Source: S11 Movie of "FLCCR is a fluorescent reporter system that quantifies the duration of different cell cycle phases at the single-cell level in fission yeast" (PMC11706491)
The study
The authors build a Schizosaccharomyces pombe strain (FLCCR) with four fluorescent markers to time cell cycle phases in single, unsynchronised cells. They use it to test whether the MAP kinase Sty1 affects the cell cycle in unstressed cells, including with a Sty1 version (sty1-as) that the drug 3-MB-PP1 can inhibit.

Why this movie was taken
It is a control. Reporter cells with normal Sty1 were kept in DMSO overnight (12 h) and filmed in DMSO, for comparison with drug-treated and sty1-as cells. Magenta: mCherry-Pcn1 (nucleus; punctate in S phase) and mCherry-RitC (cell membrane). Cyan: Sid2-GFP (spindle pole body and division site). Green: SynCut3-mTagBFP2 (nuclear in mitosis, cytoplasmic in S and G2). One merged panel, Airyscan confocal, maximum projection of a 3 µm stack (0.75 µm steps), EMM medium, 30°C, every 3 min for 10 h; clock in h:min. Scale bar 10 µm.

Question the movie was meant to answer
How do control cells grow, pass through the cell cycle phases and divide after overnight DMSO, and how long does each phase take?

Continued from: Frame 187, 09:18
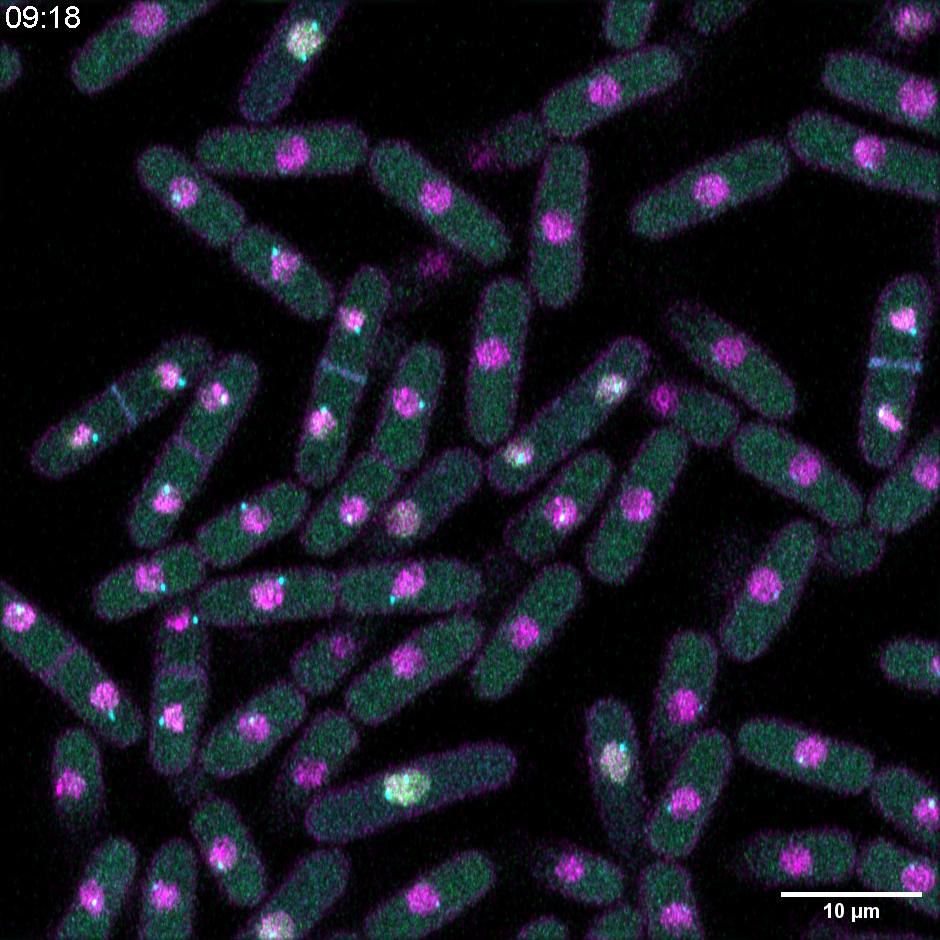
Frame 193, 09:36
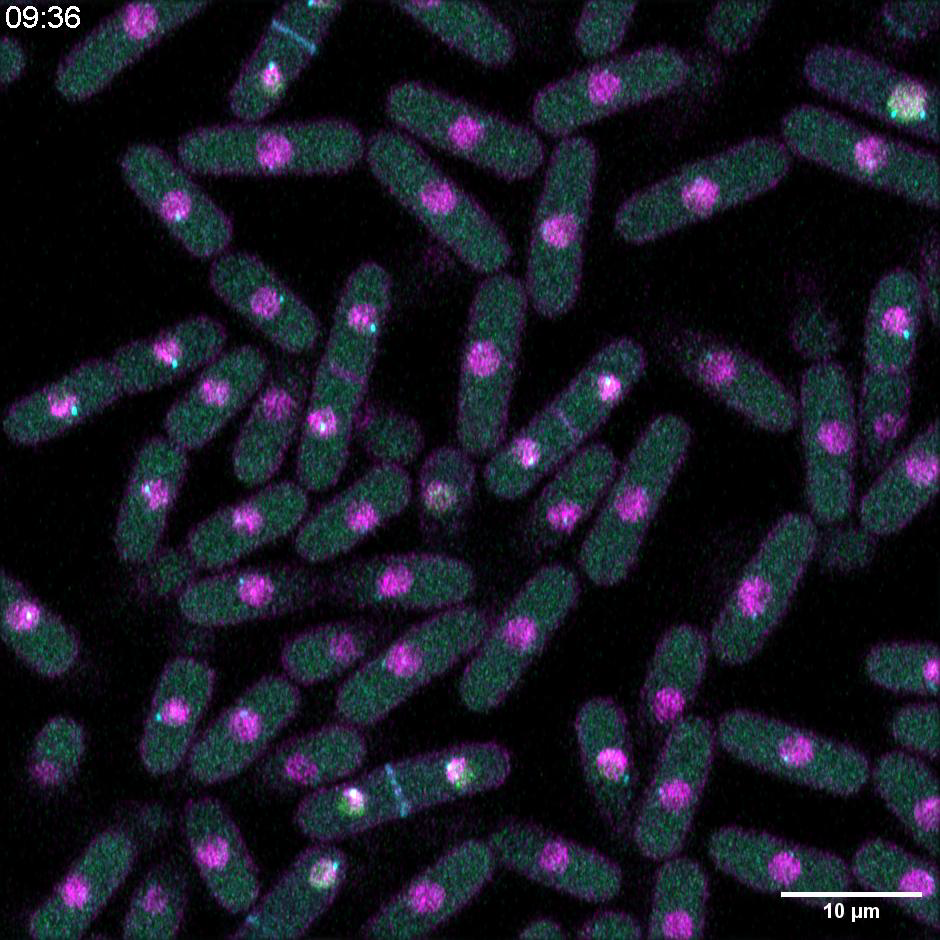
Most of the second-burst cells are finishing division, and daughters often swing out of the imaged plane when they part. The lower-left vertical and left-edge cells each lose one daughter from view by about 09:27–09:33, probably because the septum gives way under turgor rather than because a cell is lost. The pair septated at 09:18 in the left-hand cluster parts by about 09:30.

The lower 15 µm cell stretches its nucleus into a dumbbell at 09:24 and has two nuclei by 09:27 and mid-cell Sid2 as edge spots at 09:30. Its nuclei reach about 10 µm apart, then draw back to about 8 µm by 09:36, as expected once the spindle comes apart. The upper-edge cell keeps nearly the same timing. In the central diagonal cell, Sid2 holds mid-cell from 09:21 to about 09:33, and membrane alone remains at 09:36. Its small sister, SynCut3 filling its nucleus from 09:21, tilts until it is seen almost end-on.

Entry continues: the upper-right cell, cytoplasmic at 09:18, has a SynCut3-filled nucleus between two Sid2 poles by 09:36. The tilted lower-right nucleus now shows compact Pcn1, probably replicating, which supports the earlier anaphase reading.

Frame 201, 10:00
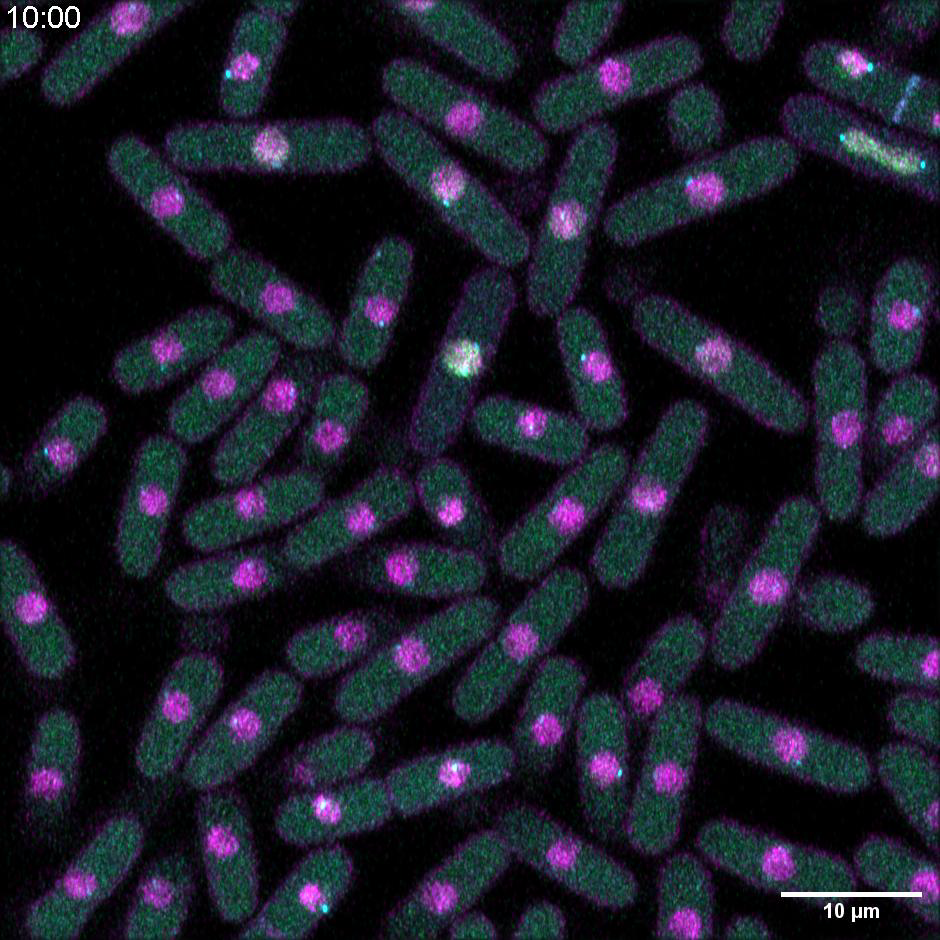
A third burst of mitotic entry begins as the last second-burst cells separate. The central vertical cell, about 14 µm long, keeps SynCut3 cytoplasmic until 09:51, then imports it by 09:57 and empties its cytoplasm by 10:00. At least four neighbours of about 14–15 µm show nuclear SynCut3 starting to rise, probably because they were born together about 2 h earlier.

The upper-right cell has two nuclei by 09:45 and mid-cell Sid2 by 09:51. The one below fills its nucleus at 09:51 and stretches it between Sid2 poles by 10:00.

The central diagonal cell hinges open at its septum at 09:45–09:48, about 45–50 min after entry, as expected if turgor splits one side of the wall first. The left-central pair parts by 09:45; its lower daughter dims, then lies flat again by 10:00, supporting tilting.

Across 10 h in DMSO, division takes about 50 min from mitotic entry, whereas entry time and size vary, so timing variation arises mainly before mitosis, probably in G2.

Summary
Fission yeast cells grow through a long G2, switch Cdk1 on abruptly and then run mitosis, septation and replication in a fixed order. About six visible cells become several dozen over 10 h in DMSO. Nuclear SynCut3 creeps up for about 15 min, then surges within roughly 10 min, and anaphase follows about 12–18 min after import starts. Sid2 leaves prominence at the poles for mid-cell as Cdk1 activity falls, about 20–25 min after entry. It stays 12–15 min, then membrane alone remains, and daughters part at about 50–55 min. Pcn1 is even in anaphase nuclei, becomes clumped about 30 min after entry while Sid2 is still at mid-cell, and evens out at about 55–60 min, so S phase probably overlaps mitotic exit and ends close to separation.

The first daughters, born between about 00:06 and 01:00, re-entered mitosis between about 01:45 and 03:03. Later entries clustered near 07:30, 08:30 and 10:00, probably because birth times were shared. Length at entry ranged from about 13 to 17 µm around the usual 14 µm.

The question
The movie answers this partly. Control cells keep growing, entering mitosis and dividing throughout. Mitosis and cytokinesis are clear: about 50–55 min from entry to separation, best followed from 00:03 to 00:57, 05:48 to 06:36, 06:45 to 07:36 and 08:24 to 09:18. Separation to next entry takes about 1 h 20 min to 2 h 20 min in the first daughters, mostly G2, and nearly 2 h 50 min in the slowest cell followed.

S phase is estimated rather than resolved: clumped Pcn1 lasts about 25–30 min in the few nuclei followed, and equally small anaphase nuclei look even, so compaction alone does not explain it, but single foci are not resolved. G1 cannot be separated. Effects of Sty1 inhibition or of DMSO itself need the comparison movies and measured signals from many cells. In a few reporter cells filmed without DMSO, SynCut3 and Pcn1 change on a similar schedule after entry.

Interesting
1. SynCut3 lingers during exit mostly on the side of the nucleus away from the Sid2 pole, beside Pcn1 (06:09–06:36, 07:24). It may be retained in the nucleolus or on rDNA. The position is fairly sure, its identity less so. A nucleolar marker and a non-phosphorylatable SynCut3 would test this.

2. Sisters enter mitosis half an hour to an hour apart. One waits until about 17 µm (06:42), an hour after its sister, yet divides at the usual pace. Its long-born daughters then re-enter after only about 1 h 25 min and 1 h 40 min, so the delay is largely made up in the next G2. Variation therefore seems to arise before entry, perhaps in Cdc25/Wee1 control or noisy cyclin levels, and size compensation corrects it, as known in this yeast (PMC6488275). The observation rests on few cells. Lineage tracking with volume, Cdc25 and Cdc13 measurements would test it.

3. After anaphase, the Sid2-marked poles shift from the outer ends of the nuclei to their sides (07:09), and nuclei drew back from about 10 to 8 µm in one cell (09:30–09:36). New cytoplasmic microtubules may turn and pull nuclei after spindle breakdown. I am moderately sure of the movement and guessing at the cause. Faster 3D imaging with tubulin, and microtubule depolymerisation after anaphase, would test it.

